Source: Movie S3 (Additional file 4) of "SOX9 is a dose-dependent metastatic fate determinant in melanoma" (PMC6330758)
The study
The authors change the levels of the transcription factors SOX9 and SOX10 and of the scaffolding protein NEDD9 in human melanoma cell lines, and test growth, invasion, metastasis and migration.

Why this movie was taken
It is one of five wound-healing movies, one per treatment. Here human A375 melanoma cells (also called A375M in the paper) carry a lentiviral shRNA against NEDD9; the file caption says "KO", but the text and methods describe a knockdown. The cells express Lifeact-mCherry (red), which labels the actin cytoskeleton. A near-confluent layer was scratched with a pipette tip to make a cell-free gap about 1 mm wide, then filmed on a widefield microscope with a 10X objective at 37 °C, one frame every 5 min for 450 min (7.5 h). Single panel, no printed clock. The white scale bar is unlabelled; the matching figure gives 50 µm.

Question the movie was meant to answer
What shape do NEDD9-knockdown cells have at the wound, and how, if at all, do they move over time?

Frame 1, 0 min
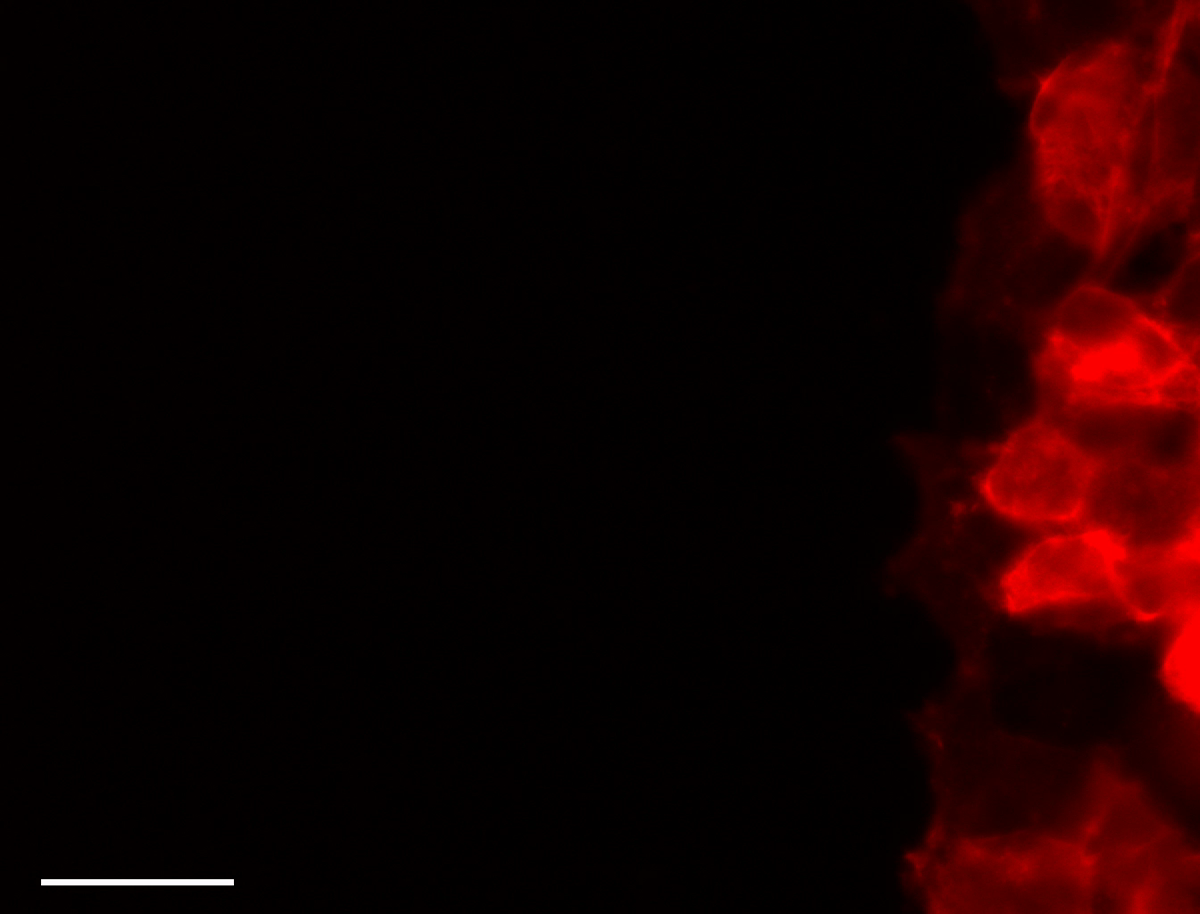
These A375 melanoma cells border a scratch, where lost neighbours free one side of each cell to extend. A migrating cell normally pushes its front out by Rac-driven actin polymerisation, grips the substrate through integrin adhesions and pulls up its rear by myosin contraction. NEDD9 is a scaffold in that circuit: in other melanoma work it links FAK and Src signalling at adhesions to DOCK3 and Rac1, favouring elongated, mesenchymal movement, and its loss favours rounded, contractile cells. The knockdown asks whether cells with less NEDD9 can still polarise and advance.

At the start the gap is empty and the margin intact, with no cell detached ahead of it. Two shapes share the edge. Several compact cells, roughly 25–30 µm across, carry Lifeact-mCherry as a cortical rim, as expected of rounded, tensed cells. Around and ahead of them lie dim, thin, spread cells or lamellae, whose border bows inward between pointed corners, probably where adhesions hold a contractile edge. So rounding is not universal. Brightness alone cannot rank their actin, because reporter expression varies between cells and widefield imaging makes thick cells brighter. Whether these edges are protruding or merely anchored, one frame cannot say.

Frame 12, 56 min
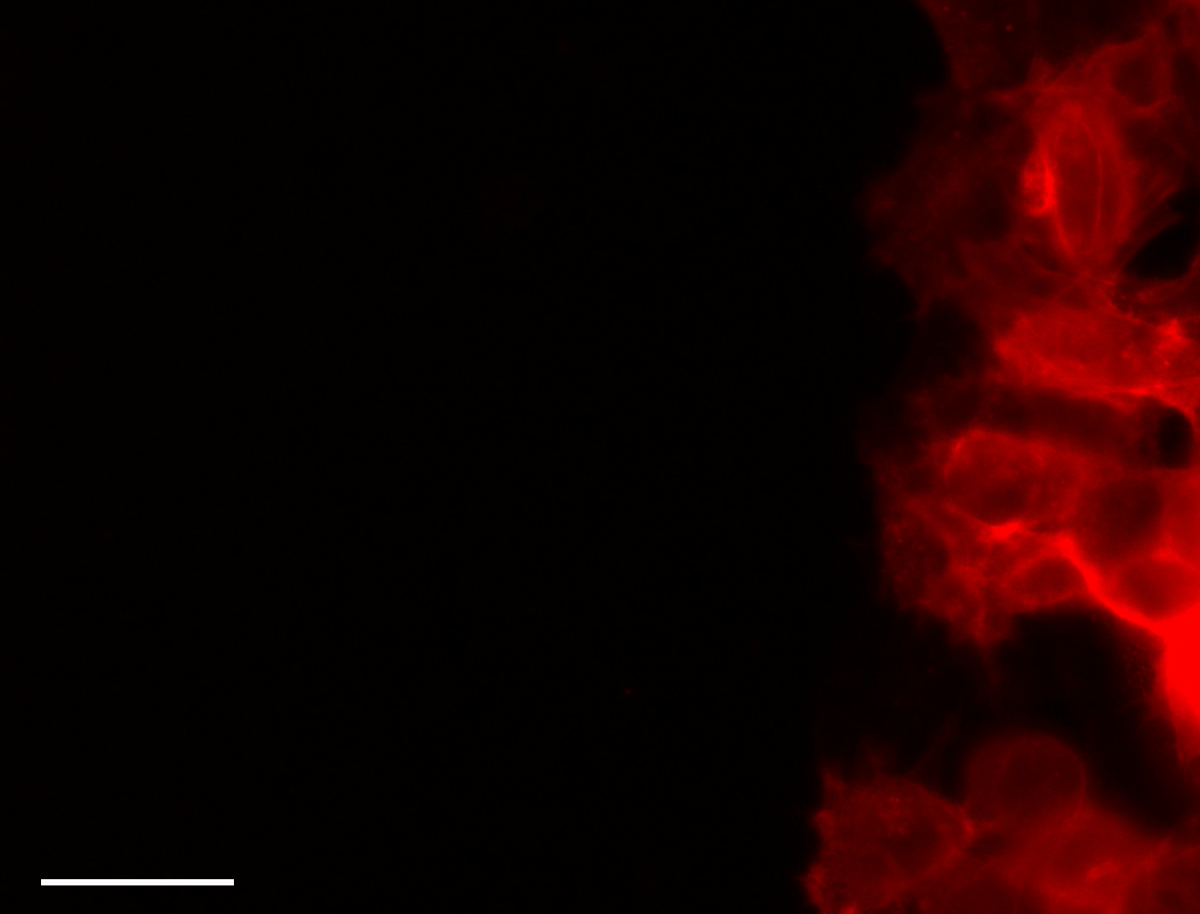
The NEDD9-knockdown cells are advancing into the gap, so less NEDD9 has not abolished protrusion. Broad, ruffled lamellae move out by about 20–30 µm at the upper and lower margin, roughly 0.4–0.5 µm/min, probably by Rac-driven actin assembly that residual NEDD9 or other scaffolds can support. The central front gains only about 6–12 µm, mainly filling its inward bows.

Neighbouring cells go through rounding out of step. The central compact cell tightens within 15 min into a near-perfect sphere about 26 µm across, with a strong Lifeact-mCherry rim, and is still rounded at 56 min, now slightly oval with a weaker rim. The compact cell touching it from below does the opposite: it loses its bright rim and spreads a ruffled, actin-rich skirt, so here rounding is a reversible state. Sharper focus on the substrate from 51 min exaggerates both the weaker rim and the ruffles. Meanwhile a cell at the lower margin becomes round behind its advancing neighbour. Cortical contraction or mitotic entry could explain either round cell, but neither divides here. Small openings between cells behind the front suggest that they pull apart as they move, though none detaches.

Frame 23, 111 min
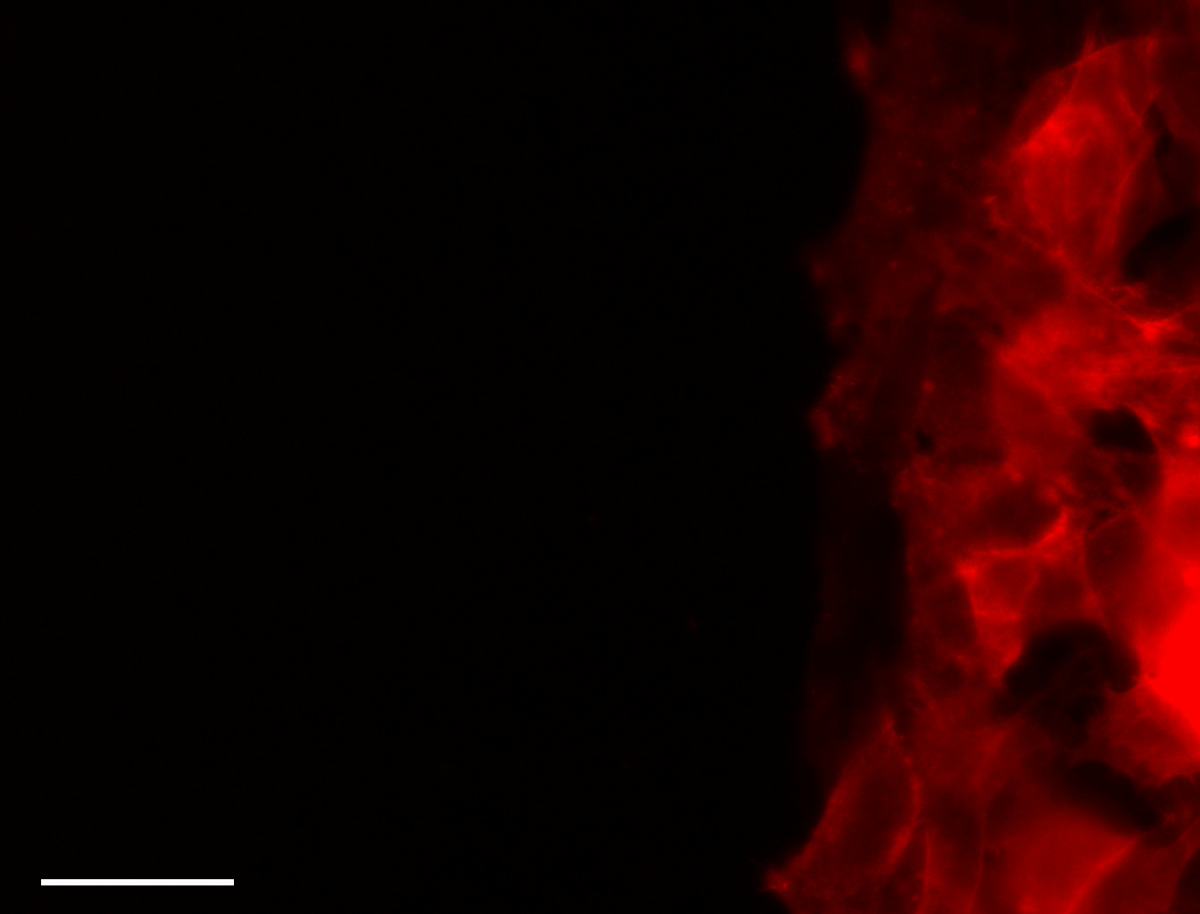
The NEDD9-knockdown cells keep advancing, now as a more joined-up front. Thin lamellae gain about 10–25 µm along much of the margin, roughly 0.2–0.4 µm/min, and the notch between the upper and central cells closes as both sides extend. In the centre, a faint, thin lamella moves ahead while the brighter cells behind it stay put or draw back slightly, so much of the advance here is spreading rather than cell-body transport. The faint signal fits a thin or low-expressing cell.

The cells can also polarise: the lower leading cell changes from a broad, ruffled shape to an oblique wedge with an actin-rich tip. Its round neighbour loses its outline between 66 and 76 min, probably by respreading, since no clear daughter pair appears, although a focus change at 76 min makes the loss look more abrupt. The central cell keeps an oval Lifeact-mCherry rim until about 81 min, then loses it while staying in place, probably as it flattens in turn. Processes bridge the lower bay, enclosing a hole; contact is re-forming, but cohesion remains incomplete.

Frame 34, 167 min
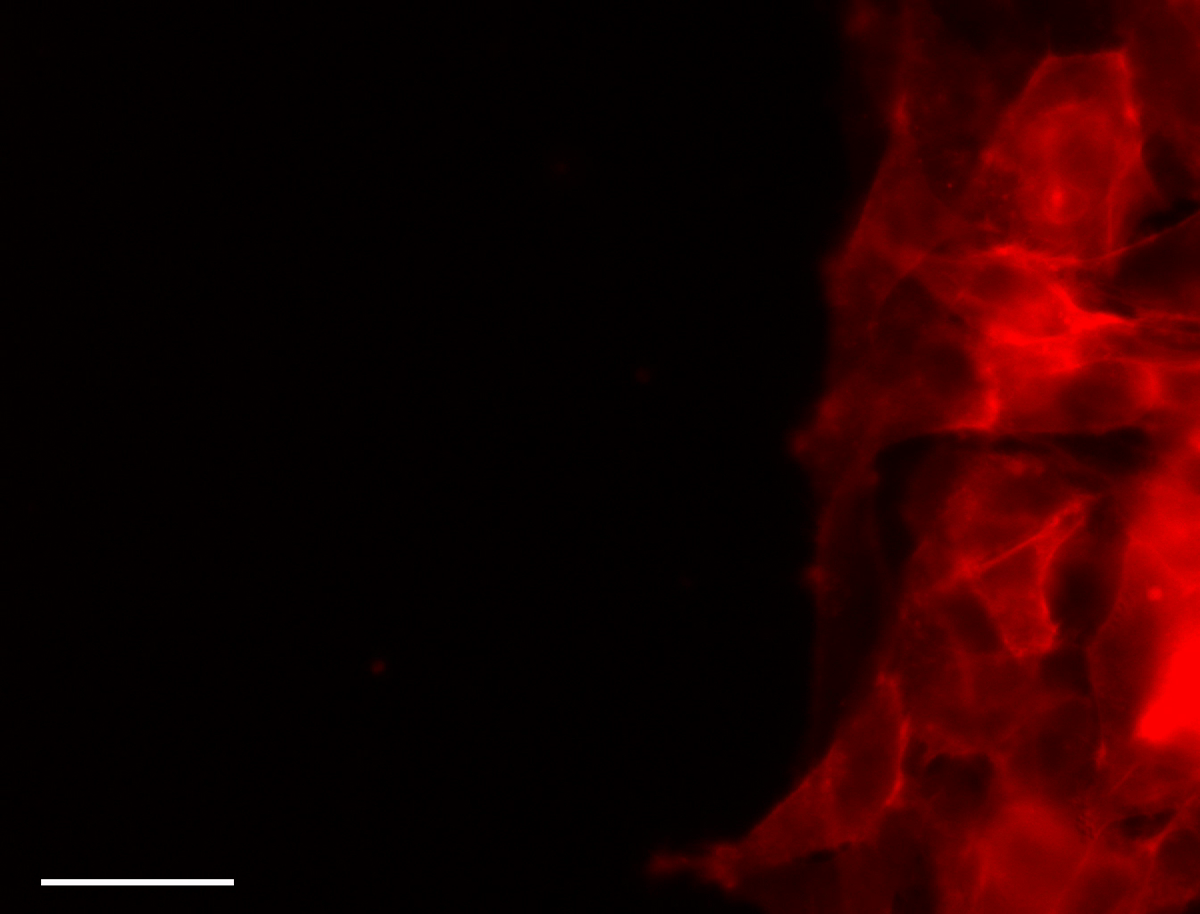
The NEDD9-knockdown front has largely stalled except at its lower edge, where one cell keeps polarising. The wedge-shaped leader gains little for 20 min, then drives its actin-rich tip about 30 µm further into the gap, reaching roughly 0.7 µm/min. Its rear actin rim follows by only about 5 µm, so the cell is stretching, with protrusion outrunning rear retraction. This elongated, mesenchymal-like shape shows that knockdown does not force every cell to round up. Elsewhere, the central lamella and most of the upper margin hold their edge; only the upper margin's projecting corner, beside the former notch, slips back by about 3–5 µm, so the lamellar gains mostly persist without growing.

The upper and central cells also come apart. A small opening between them enlarges from 121 min and, by 167 min, joins a deeper hole to form a straight cleft about 70 µm long. Its taut border, with new straight Lifeact bundles nearby, suggests actomyosin tension exceeding weak cell–cell adhesion, although sharper focus may accentuate the bundles. The joined-up front of 111 min was therefore temporary.

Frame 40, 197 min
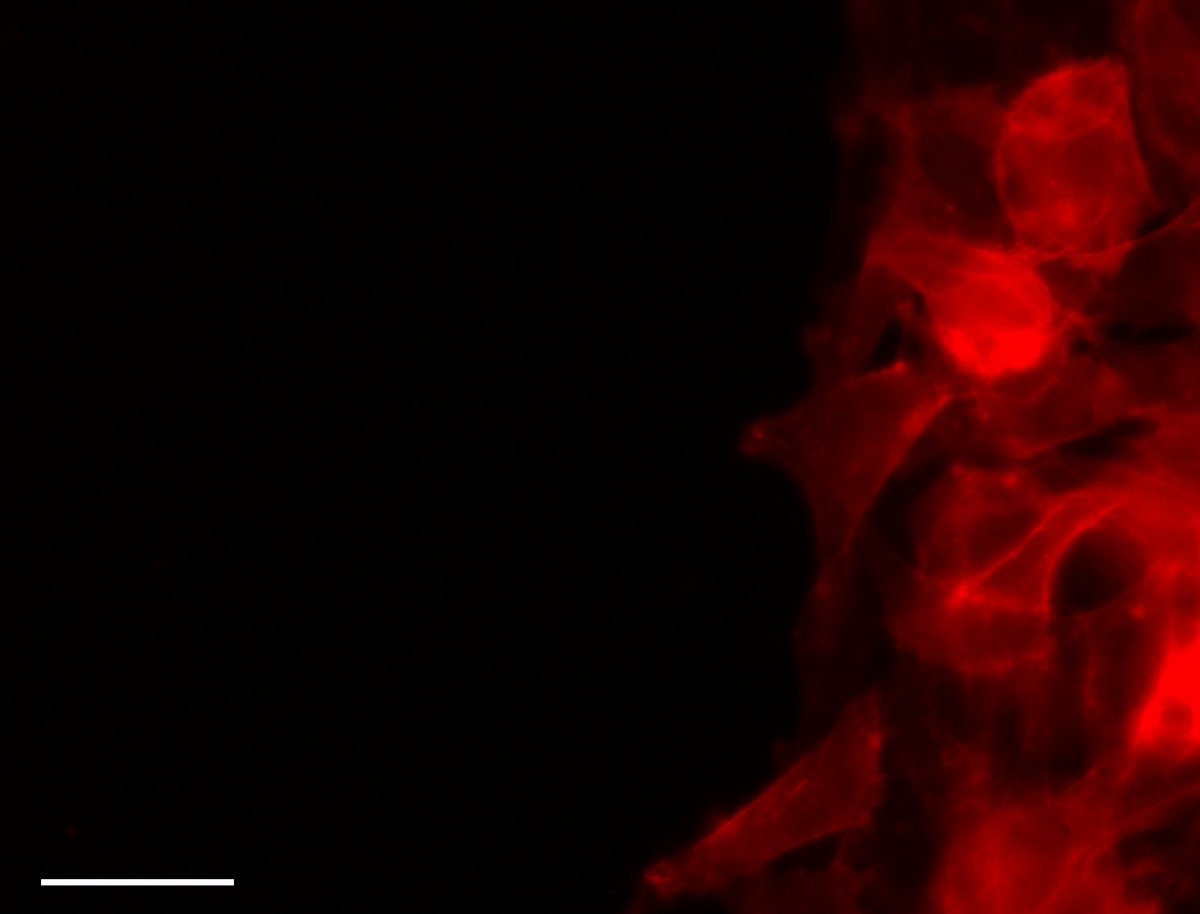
Neighbouring NEDD9-knockdown cells now take opposite shapes: a second leader polarises while two cells behind it round up. The central leader draws its broad lamella into a triangular front, and its actin-rich tip advances about 13 µm, roughly 0.4 µm/min. Its sides bow inward and a Lifeact-rich bundle sharpens along its rear, consistent with protrusion at one site while actomyosin tightens elsewhere. A new gap opens between it and its upper neighbour around 192–197 min, so contacts keep loosening.

That bright upper neighbour pulls in its rearward processes from about 182 min and is nearly round by 197 min; the polygonal cell above follows after 187 min. Contractile rounding or early mitosis would look alike here, and neither cell divides.

The lower leader's tip stalls after a small gain by 182 min, then slips back slightly. Its rear edges forward about 5 µm and loses its bright actin rim, leaving a slimmer spindle: protrusion has paused while the rear partly catches up.

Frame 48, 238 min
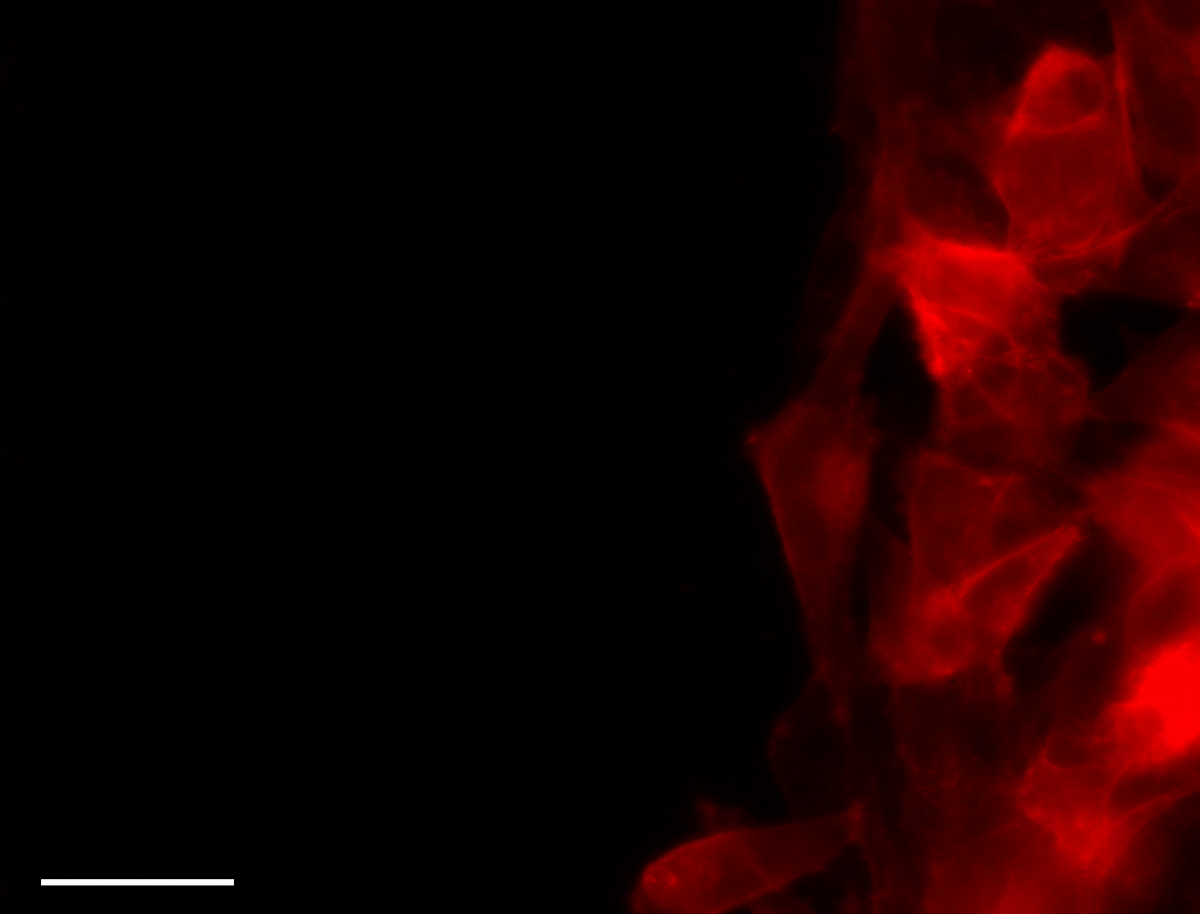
The central NEDD9-knockdown leader now releases its rear. Between 197 and 212 min its back edge retracts nearly 20 µm, over 1 µm/min, while the tip stays put. Lifeact gathers where the rear recoils, then fades by 238 min, as expected if adhesions let go under actomyosin tension and the contracted cortex then relaxed. The cell ends up stretched along the margin rather than further into the wound, and the gap behind it widens to about 20 µm. Rear release is therefore possible with less NEDD9, but here does not yield forward travel.

Its bright neighbour stays round until about 217 min, then respreads into an angular cell whose actin bundles fan out over a dimmer cell lying beside and beneath it. That favours a transient contractile state over mitosis. The polygonal cell above stays compact but tapers.

The lower leader's tip gains only about 3 µm. Its rear swings round, and its front becomes blunt and bulbous by 238 min, probably as the cell body moves forward, while a thin tail still holds it behind. From about 212–217 min it also raises a small ruffling side protrusion along its upper flank, and a dim cell bulges out between the two leaders.

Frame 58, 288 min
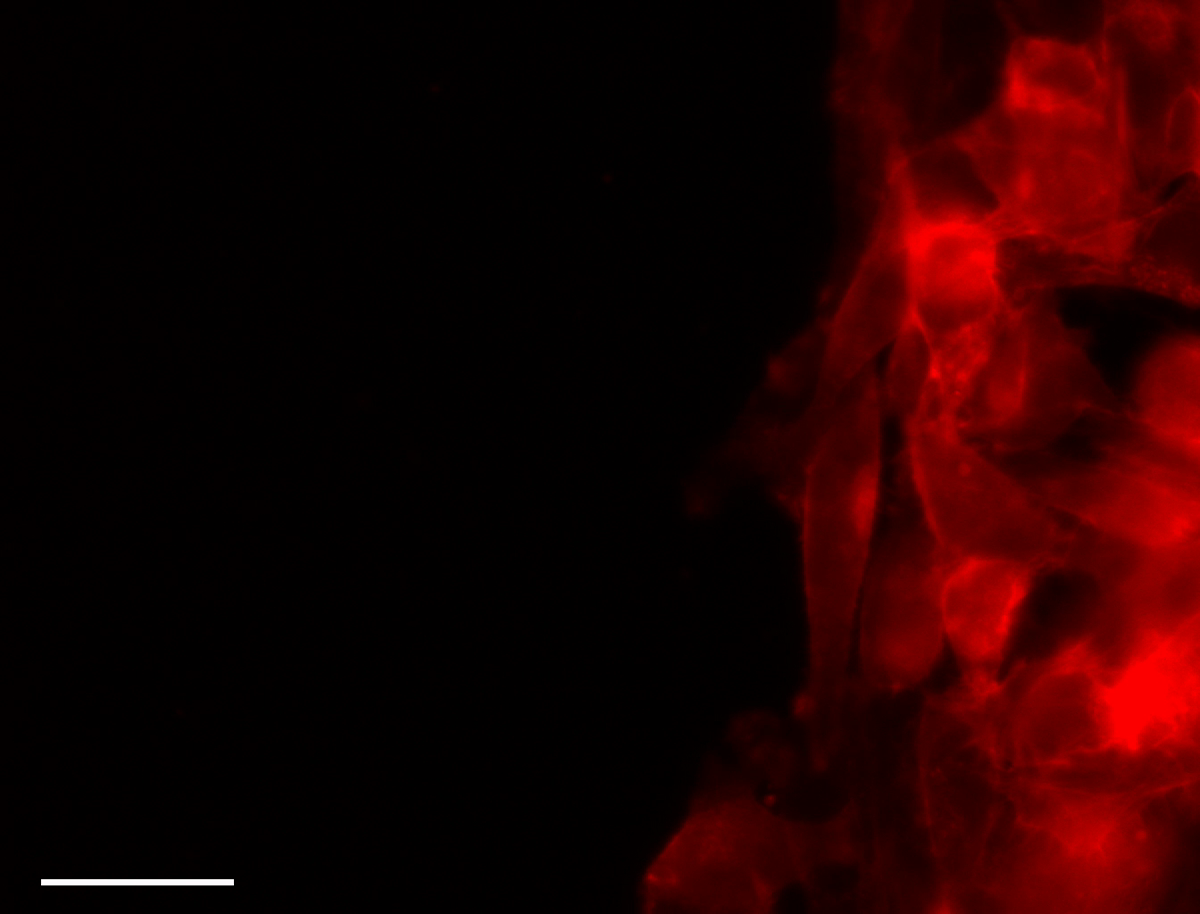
Polarity in these NEDD9-knockdown cells proves short-lived: both leaders lose their fronts, while a neighbour takes over the central advance. The central leader's pointed tip slips back slowly to about 273 min, then withdraws by roughly 9 µm within about 5 min, and the cell becomes a narrow spindle lying along the margin. Such a fast pull-back suggests front adhesions giving way under contractile tension. A faint, thin lamella, probably from the dim cell above, already extends past this tip from about 253–258 min, before it collapses, and ends nearly 20 µm beyond it.

The lower leader enlarges its side protrusion and spreads into a broad fan, with no forward gain. Its effort now goes sideways, as if protrusion is no longer confined to one site. The dim cell between the leaders pushes out knobbly lobes from about 278 min, and these merge with the fan.

Behind them, the bright cell contracts again into a compact block about 22 µm across, from which a speckled, actin-rich end tapers down beside the dimmer overlapping cell. The angular cell below, crossed by the straight bundles, shortens its process and rounds within a Lifeact-rich rim. Shifting followers and a new process narrow the central gap to a slit.

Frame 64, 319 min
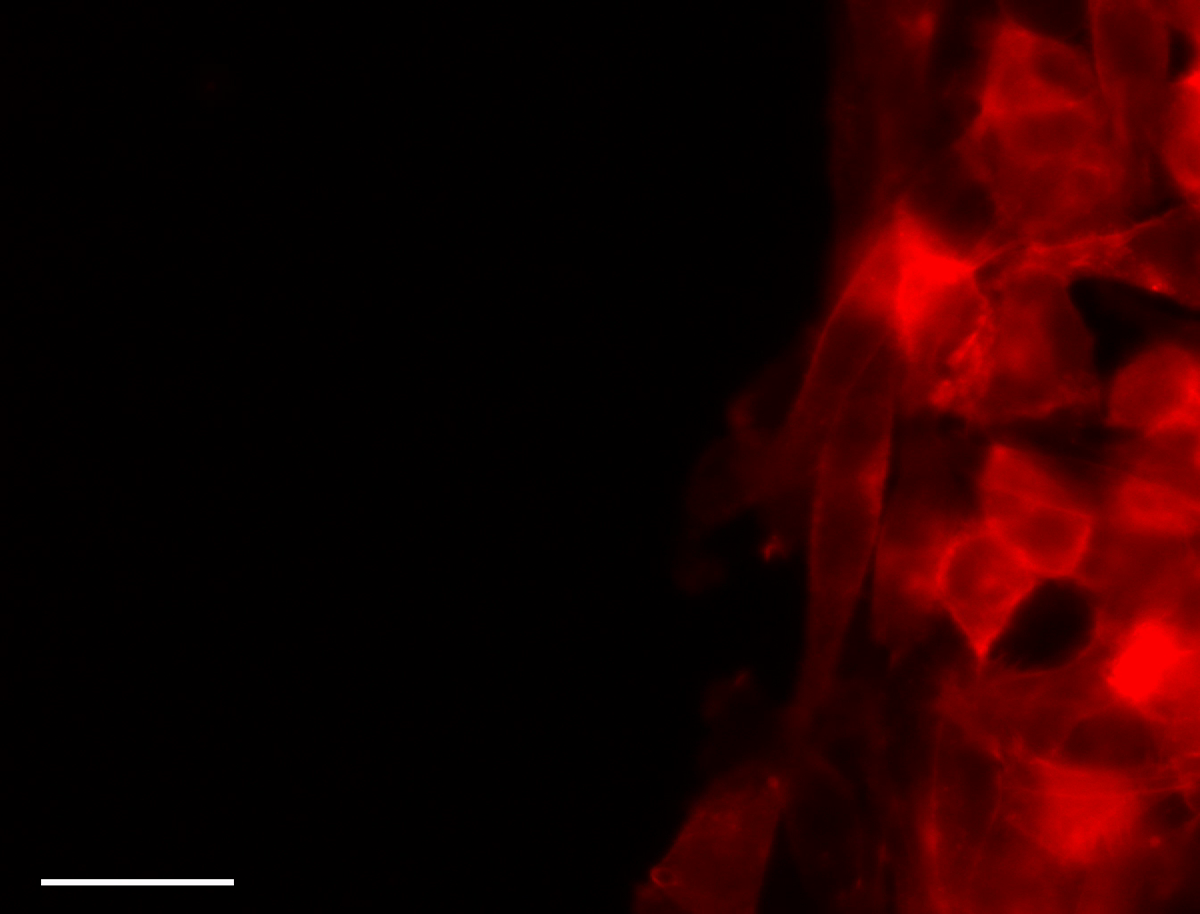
Contact release dominates this interval: a NEDD9-knockdown cell behind the front loses its hold on the speckled, actin-rich end of the bright cell above and contracts. From about 298 min its upper end narrows to a taut point at that contact. The point gives way between 313 and 319 min, and the cell recoils about 10 µm into a compact shape with a strong Lifeact rim, as expected if actomyosin tension overcame a weak junction. It now abuts the rounded cell beneath it. They resemble daughters but were separate cells before, so this is not division.

The bright cell loses its compact shape again and becomes a tapered wedge by 319 min. From 303 to 313 min a single outline encloses it and the speckled part, which is therefore most likely its own tapered lower end rather than another cell; the dimmer cell with the smooth outline stays separate beside it.

At the margin, the faint central lamella broadens along the gap with little outward gain, while the dim cell behind it moves up about 5 µm. The lower leader draws in its fan and detaches from the cells behind it, but its tip holds still: its rear has released without forward travel. A dim lobe stays along its upper side.

